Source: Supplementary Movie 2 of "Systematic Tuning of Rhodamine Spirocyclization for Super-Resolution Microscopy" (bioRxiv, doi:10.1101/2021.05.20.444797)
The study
The authors chemically modify rhodamine dyes to shift the balance between a fluorescent open form and a non-fluorescent closed (spirocyclic) form, and test the resulting probes on HaloTag and SNAP-tag proteins in human U-2 OS cells, by live-cell imaging or by single-molecule localization microscopy.

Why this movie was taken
It shows the raw camera data behind a localization-microscopy test of probe 26, a trifluoroethylamide derivative of the green dye rhodamine 500R carrying a HaloTag ligand. The cells are fixed U-2 OS cells stably expressing HaloTag fused to the microtubule-binding protein Cep41, labelled with 1 µM probe overnight. They are in phosphate-buffered saline (pH 7.4), without additives or low-wavelength irradiation. Single greyscale panel; bright signal is fluorescence from the probe. The listed frame rate is "100 fs", presumably 100 frames per second; no clock is printed, and many frames in the file may be duplicates. Scale bar 10 µm. The file was matched to this movie by its caption and file order; nothing in the frames names the sample.

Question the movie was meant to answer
How does the fluorescence of this probe behave from frame to frame under these conditions, and where in the field does signal appear?

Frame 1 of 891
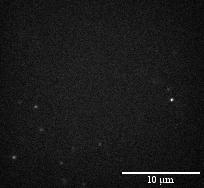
These fixed U-2 OS cells carry HaloTag fused to Cep41, a protein that binds along microtubules, so each HaloTag that has reacted with the ligand holds one molecule of probe 26 covalently at a microtubule-associated site. Fixation has stopped microtubule growth and transport, leaving the dye's own chemistry as the main thing expected to change. Rhodamines of this kind exchange between an open, fluorescent xanthene and a closed spirolactam that neither absorbs the excitation light nor emits. An electron-poor amide such as trifluoroethyl sets where that balance lies. The experiment asks whether the bound probe opens and closes spontaneously, in plain buffer and without activating light, sparsely enough to locate molecules one at a time.

At this instant almost the whole labelled population is dark: about ten separate spots emit, each roughly the size of a diffraction-limited image, as expected of single open molecules. Their range from one intense emitter to barely detectable ones may reflect differences in focus, orientation or time spent open within the exposure. Most lie in the lower part of the field, and no microtubule can be traced through so few points. Closed dye is the likely reason for the darkness, but bleaching or sparse labelling would look the same in one frame; recurring new spots would argue for switching.

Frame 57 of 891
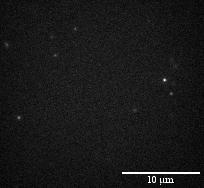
Individual bound probes are most likely opening briefly and then going dark, so a different small set of molecules reports at each moment. None of the original emitters is still lit. The brightest went dark early, and an equally intense one now shines about 2.7 µm away. The fixed sample and the dark frames between argue for a second molecule rather than movement. The number of emitters fell to two or three faint ones mid-interval, then returned to about ten, which looks like chance fluctuation rather than steady depletion.

Bleaching could explain the losses but not the new signals, so this supports switching, though loose dye sticking briefly is not excluded. The reservoir is probably closed spirolactam, opening thermally or with help from the excitation light. Each bright period ends within the gaps sampled here, but possible duplicate frames prevent a reliable lifetime. Emitters now lie mainly in the upper half, so the earlier lower-field bias was probably a chance sample.

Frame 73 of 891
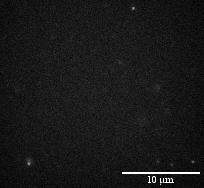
Bound probes keep trading places between dark and fluorescent states, with no sign of the switching population running down. The sharp emitters lit at the start are dark by the end, replaced by about seven others, a few of them faint; between seven and eleven emit at moments in between. An intense emitter appears at frame 61 about 1.1 µm from the earlier bright one, more likely a second fixed molecule than one that moved. It is just as intense at 63 and dark by 65, so its open period outlasted a single exposure.

Other sites also stay lit beyond one exposure. Near one edge, a spot emits at 57, 59 and 61 with varying brightness before going dark, and a very faint spot in the upper part of the field stays lit at one place throughout. That could be one dye with long or repeated open periods, neighbouring HaloTags opening in turn, or a weak background source.

One emitter now has a diffuse halo, probably a second, out-of-focus molecule overlapping it. Microtubules still cannot be traced; their pattern would require positions accumulated over many frames.

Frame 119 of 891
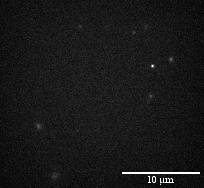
Single bound probes keep opening and closing at scattered sites, and the dark reservoir still shows no sign of running out. The sharp emitters lit at the start are dark a few frames later. The count reaches about fourteen at frame 79, the most so far, falls to about four at 97, and about eight molecules emit at the end. The most intense of these sits where nothing was lit shortly before.

The faint spot in the upper part of the field stays lit at about the same low level until frame 111 and is dark from 113 on. Nearly 0.4 s of even emission at the presumed rate, lost within two frames, fits a single long-lived emitter that closed or bleached better than neighbouring HaloTags opening in turn or a steady background.

The emitters differ in width as well as brightness. The compact, intense one is probably near focus, while the broader, dimmer ones probably lie at other depths in the cell. Slowly moving loose dye could also blur. At one moment two faint emitters sit only about 0.5 µm apart, still separable because so few neighbours are open. Such sparseness suits localization, although no microtubule emerges from single frames.

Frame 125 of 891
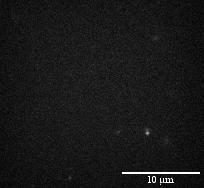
Most bound probes are open for no longer than an exposure or two. None of the roughly eight emitters at frame 119, including the most intense, is lit at 121, where about twelve shine at new sites. Two clear emitters and a few faint ones follow at 123, then about five at 125, and no sharp site carries over between any of these moments. At the presumed 100 frames per second, two frames span 20 ms, so these open periods last around 20 ms or less, and part of the brightness spread may reflect molecules open for only part of an exposure. Brief visits by loose dye could look similar.

Longer openings such as those seen earlier are therefore the exception here. The brightest final emitter has a dimmer, broader partner about 0.5 µm away, perhaps another molecule out of focus. The swing from twelve to five is within earlier fluctuations and does not indicate bleaching.

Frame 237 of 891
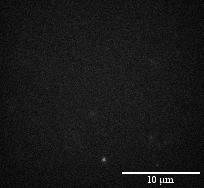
Bound probes keep opening briefly at new sites, and the closed reservoir still supplies bright molecules more than a quarter of the way through the movie. The brightest starting emitter and its dim partner soon go dark, and samples tens of frames apart show different sets of sharp spots. Followed more closely, some sites last or return. One intense emitter is lit at frames 219 and 221, and a dimmer one emits within about 0.1 µm from 231 to 237, possibly the same dye reopening or a neighbouring HaloTag. The one clear emitter at the end has been on since 233.

About five or six molecules emit in most samples, rising to about ten, mostly faint, around frame 200. Only one clear emitter and a few faint ones remain at the end, but intense molecules appeared around frames 161, 201 and 219, so this low count more likely reflects chance than bleaching.

Openings are widespread but not uniform. A zone about 6 by 15 µm near the middle of the field holds only about a third of the openings expected from an even spread, and one corner is nearly empty. The gap is probably the nucleus, which lacks microtubules, and the corner lies perhaps beyond the cell edge. Loose dye sticking at random would not respect such borders. Too few are open together to trace a microtubule.

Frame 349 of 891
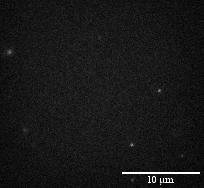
The closed reservoir still feeds the fluorescent state, and the recovery from one clear emitter to about seven supports the earlier view that the low count was chance rather than bleaching. The number of open molecules fluctuates: about four at frame 256, eight at 293, four at 312 and eight at 330, as expected if probes open independently. Bright molecules still appear at frames 274 and 330.

One molecule stays lit at a single place from frame 305 to 311, dimming at the end, and is dark by 313. That opening lasts about 60 ms at the presumed rate, well beyond the usual one, unless neighbouring HaloTags opened in turn.

A steady supply shows that many closed probes remain, but not that each molecule recloses and survives; some could bleach after a single opening while a large reservoir hides the loss.

A broad, dim patch about 1.5 µm across at frame 330 is gone by frame 349. It was probably a molecule well out of focus, or loose dye moving during the exposure. Openings again largely avoid the middle zone and the empty corner, with no filament visible in any one frame.

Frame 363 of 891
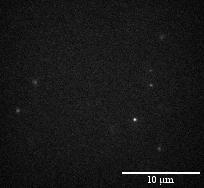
Some bound probes stay open for more than one exposure, and at least one site may reopen. Most emitters turn over between frames 349 and 351, yet one sharp molecule stays lit at the same place, with a faint one in the upper field. Because the rest of the set changes, a duplicated exposure cannot explain this, although an opening that straddles two exposures would also show in both.

Another site is lit at frame 351, dark from 353 to 361, then lit again at frame 363 within about 0.1 µm. Reclosing and reopening of one dye would answer the earlier doubt about reuse, but an adjacent HaloTag is equally possible.

Openings thin to two faint signals at 359, although one intense molecule opens at 355, and recover to about seven. An intense emitter ends about 0.6 µm from the centre of a diffuse patch seen at 361, probably a separate molecule; loose dye settling is less likely.

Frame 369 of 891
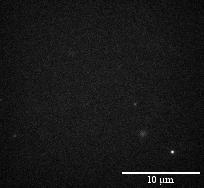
Most bound probes still turn over between exposures, but one fixed site keeps contributing, which strengthens the case that some dyes stay open longer or reopen. All seven emitters at frame 363 are dark by 365, replaced by three sharp ones. One of these sites, near the edge of the field, is clearly lit at 365 and faintly lit in the same place at 367 and 369, while almost everything around it changes. A single dye open or reopening for part of an exposure would explain the dimming, as would neighbouring HaloTags opening in turn.

Openings rise to about eight at 367, counting faint ones, then fall to one intense molecule and a few faint signals at 369. The intense one was not lit at 367.

A faint, elongated patch at 365 is absent at 367, and a compact blur lies within its area at 369. Out-of-focus molecules opening separately are likely, although loose dye moving during exposure could also smear light this way.

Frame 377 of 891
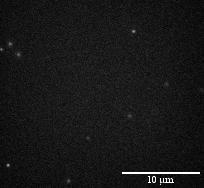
The number of open bound probes swings from almost none to one of the larger counts within two frames. About five molecules emit at frame 369, seven at 371 and four at 373; at 375 a single faint signal is left, the darkest exposure so far, and at 377 about ten emit, nearly matching the first frame. No change in the reservoir is needed for so fast a swing: independent openings averaging about seven per exposure should leave an occasional exposure almost empty. The reservoir is still well stocked over 40% of the way through the movie, although bleaching of individual dyes could remain hidden within it.

No sharp site lit at 369 is lit again later; only the diffuse patch persists to 371. The repeatedly active edge site is dark, either reclosed or bleached. The intense molecule at 369 also goes dark, and an emitter at 373 about 1.9 µm away is probably a different molecule.

Three molecules open together at 377 within about 2.2 µm near one edge. Denser Cep41 sites could favour this, but chance would suffice, and the three do not line up as a filament.

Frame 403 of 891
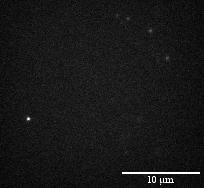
One labelled site now gives the clearest case so far of prolonged, strong emission. Of the three molecules that opened together near one edge, one stays lit at the same place in every exposure checked from frame 377 to 385, varying in brightness without fading, while every other sharp emitter turns over; it is dark at 387. That spans at least 80 ms at the presumed rate. Its position scatters by only about 0.02 µm, so a single dye with an unusually long opening is more likely than several HaloTags opening in turn. A faint signal at 389 about 0.7 µm away is probably another molecule.

The open population thins to a few barely detectable signals at 389, with one intense opening at 391, recovers to about six at 393 and up to ten, mostly dim, at 399, and ends with one intense, compact molecule and a few faint ones. That strong opening, like another at 401, again fits a closed reservoir that still holds usable dye. A diffuse patch at 385 is brief, probably out-of-focus or loose dye.

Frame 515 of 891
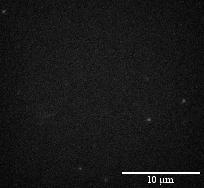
Bound probes go on opening at scattered sites well past the movie's midpoint, so the closed reservoir still supplies fluorescent molecules. The intense molecule at frame 403 is as bright at 405, dimmer at 407 and dark by 409: even the strongest emitters can stay open over several exposures, about 40 to 60 ms at the presumed rate, and the dim last image probably caught it closing, or bleaching, partway through.

Equally intense molecules open elsewhere at 407, 437, 439, 457 and 463, so strong emission has been lost neither to bleaching nor to focus drift. The count stays variable: about twelve at 407, five at 441, a few faint ones at 459, six to eight at 479, two at 491 and five or six at 515.

Most other sites light once and are not seen again soon, as expected of many labelled HaloTags that are each rarely open. Openings continue to avoid the middle zone and one corner, where about a quarter and a sixth of an even share occur.

A broad, dim patch at 479, gone by 497, is probably out-of-focus or loose dye.

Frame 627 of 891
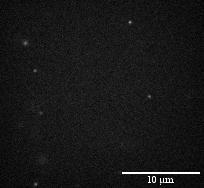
The closed reservoir still holds dyes that can emit strongly, about 70% of the way through the movie. Compact, bright molecules appear at frames 525, 533, 535, 571, 597 and 609, as often as before. At 591 only about three dim, mostly broad signals remain, yet by 609 several molecules are sharp again, as expected if dyes at different depths open independently.

The count swings from about six at 533 to roughly ten at 553, two at 571 and about seven at 627, with no steady decline in this interval. At 553 a bright emitter opens about 0.2 µm from the site that stayed lit from 377 to 385. That offset is well beyond the scatter seen during the long opening, so a neighbouring HaloTag is more likely than the same dye, unless the sample drifted.

At 609 two intense molecules open about 1 µm apart, with a third within 3 µm. Locally dense Cep41 could favour this, though chance would suffice. Several emitters at 627 lie loosely along one side, too widely spaced to indicate a microtubule.

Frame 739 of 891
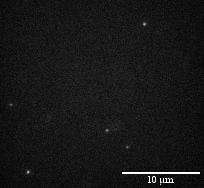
The closed reservoir is still supplying fluorescent dye more than 80% of the way through the movie. About six molecules emit in a typical exposure, but single exposures range from two, at frames 707 and 727, to eleven, at 689 and 723, a spread that independent openings would produce. At 683 every signal is dim or diffuse, yet compact, intense molecules shine at 665 and 671 and two bright ones at 739, so focus and dye brightness have probably held.

Most sites again appear only once, as expected of a large pool of labelled HaloTags, each rarely open. One site near an edge is faintly lit at 665 and again at 703 within about 0.1 µm. One dye may have reclosed and reopened, but a neighbouring HaloTag would look the same. Openings still avoid the middle zone and one corner, which random sticking of loose dye would not explain.

At 739 the five clear emitters are more than 3 µm apart, far beyond the diffraction limit, so each could be localized separately, though no microtubule can be traced through them.

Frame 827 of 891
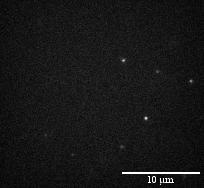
The closed reservoir still yields strong, sharp openings more than 90% of the way through the movie, so the switching population has not run out. The open set thins to about four faint signals at frame 769, then recovers to about seven emitters at 827. The compact, intense molecules at 755, 781, 799, 813 and 827 make that dip look like chance rather than bleaching or focus loss.

A moderate emitter near one edge at 739 is dark at 753, and a faint signal returns within about 0.2 µm at 769. One dye may have reclosed and reopened for part of an exposure, but a neighbouring HaloTag or loose dye is equally possible.

Near the opposite edge, openings at 751, 783, 785, 797, 813 and 827 lie roughly in a row within about 2 µm. Those at 751, 785 and 813 share one site to within about 0.2 µm, perhaps one dye reopening or close neighbours; the others are at least 0.3 µm apart and so probably different molecules. They could sit along one Cep41-decorated microtubule, which fits the row better than chance but does not prove it.

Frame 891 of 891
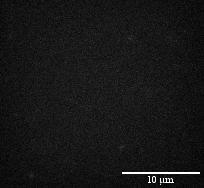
Bound probes go on opening briefly and independently to the end, although the movie closes on one of its darkest moments. All seven emitters at frame 827 are dark by 837, where only one moderate and a few faint signals remain. About five molecules emit at 849, eleven mostly dim ones at 859, one clear emitter at 869 and seven at 881; just three barely detectable signals are left at 891. As nine emit at 889, chance is the likeliest reason for the final dip.

At 891, a faint signal lies within about 0.1 µm of a dim emitter from 827, a site dark in between. One dye may have reclosed and reopened, though a neighbouring HaloTag or loose dye would look alike.

Across the movie, new molecules keep appearing without added activating light, as expected of spontaneous spirolactam opening, though help from the excitation light remains possible. The average count falls gently, from about eight to about six per exposure, so slow bleaching probably accompanies the switching. Taken together, the openings outline the cell: they are about five times sparser in a central zone, probably the nucleus, nearly stop beyond a border at one corner, probably the cell edge, and elsewhere line up in short rows more than chance allows, as expected of Cep41 on microtubules.

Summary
Each HaloTag–Cep41 in these fixed cells holds a probe that can be open and fluorescent or closed and dark. Most labelled sites are probably closed at any instant, since about seven emitters shine together on average and about fourteen at most. At frame 1 about ten molecules emit; all are dark by frame 57, and others have appeared elsewhere. Between exposures two frames apart, only about 6% of clear emitters are still lit in place, suggesting openings mostly of about 20 ms or less at the presumed rate. A few last longer: one intense molecule spans 403–407, one site spans 377–385, and a very dim one holds steady through 57–111.

The count fluctuates widely, as independent openings would: one at 375, ten at 377, two at 571, eleven at 859 and three at 891. Beneath this it falls gently, from about eight per exposure in the first tenth to about six in the last, while intense openings continue to 857. A large reservoir of usable dye with slow bleaching would explain both. The whole movie nominally lasts about 9 s, less if frames are duplicated.

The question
The movie answers this largely. Probe fluorescence is intermittent: sparse single emitters appear and vanish, mostly between neighbouring exposures (119–125, 363–365), and new ones keep arising to the end without activating irradiation. Emitters are usually far enough apart to localize singly.

Signal looks scattered in single frames but is not evenly spread. Accumulated over the movie, openings crowd into bands on either side of a central zone about 6 by 15 µm that is about five times sparser, probably the nucleus, and they nearly stop beyond a border at one corner, probably the cell edge. Within the bands, neighbouring openings line up more than chance allows, as expected of Cep41 along microtubules. This supports bound probe as the main source, although no continuous microtubule is resolved with so few positions. A companion movie of another probe on Cep41, with about ten times more openings, gives an unmistakable filament network when accumulated the same way.

Two points remain open. Possible duplicate frames make lifetimes uncertain within about twofold. Spontaneous opening and opening helped by excitation light are not separated, and a minority contribution from loose dye is not excluded.

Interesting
Some sites emit far longer than the rest (57–111, 305–311, 377–385), and others recur (219–221 and 231–237; 351 and 363). Openings within 0.13 µm of an earlier one are about twice as frequent as the local density predicts, even hundreds of frames apart. One dye may reopen, or neighbouring HaloTags may open in turn; confidence that sites are reused by the same dye is low to moderate. A local protein environment might stabilize the open dye. Tracking sites under sparser labelling and varied pH would help distinguish these.

Near one edge, openings at 751–827 lie roughly in a row, and the same narrow strip collects about twenty openings through the movie, more than twice as many as neighbouring strips. They could decorate one microtubule; confidence is moderate. A longer recording and an overlaid tubulin stain would test this.

Broad, dim patches come and go (330, 369, 479). Most are probably dyes bound at other depths, though mobile or loosely attached dye would also blur. Confidence is moderate that they are not in-focus, immobile single molecules, but low about which alternative applies. Three-dimensional localization could identify depth; cells lacking HaloTag, or blocked with a non-fluorescent ligand before labelling, would reveal nonspecific dye.

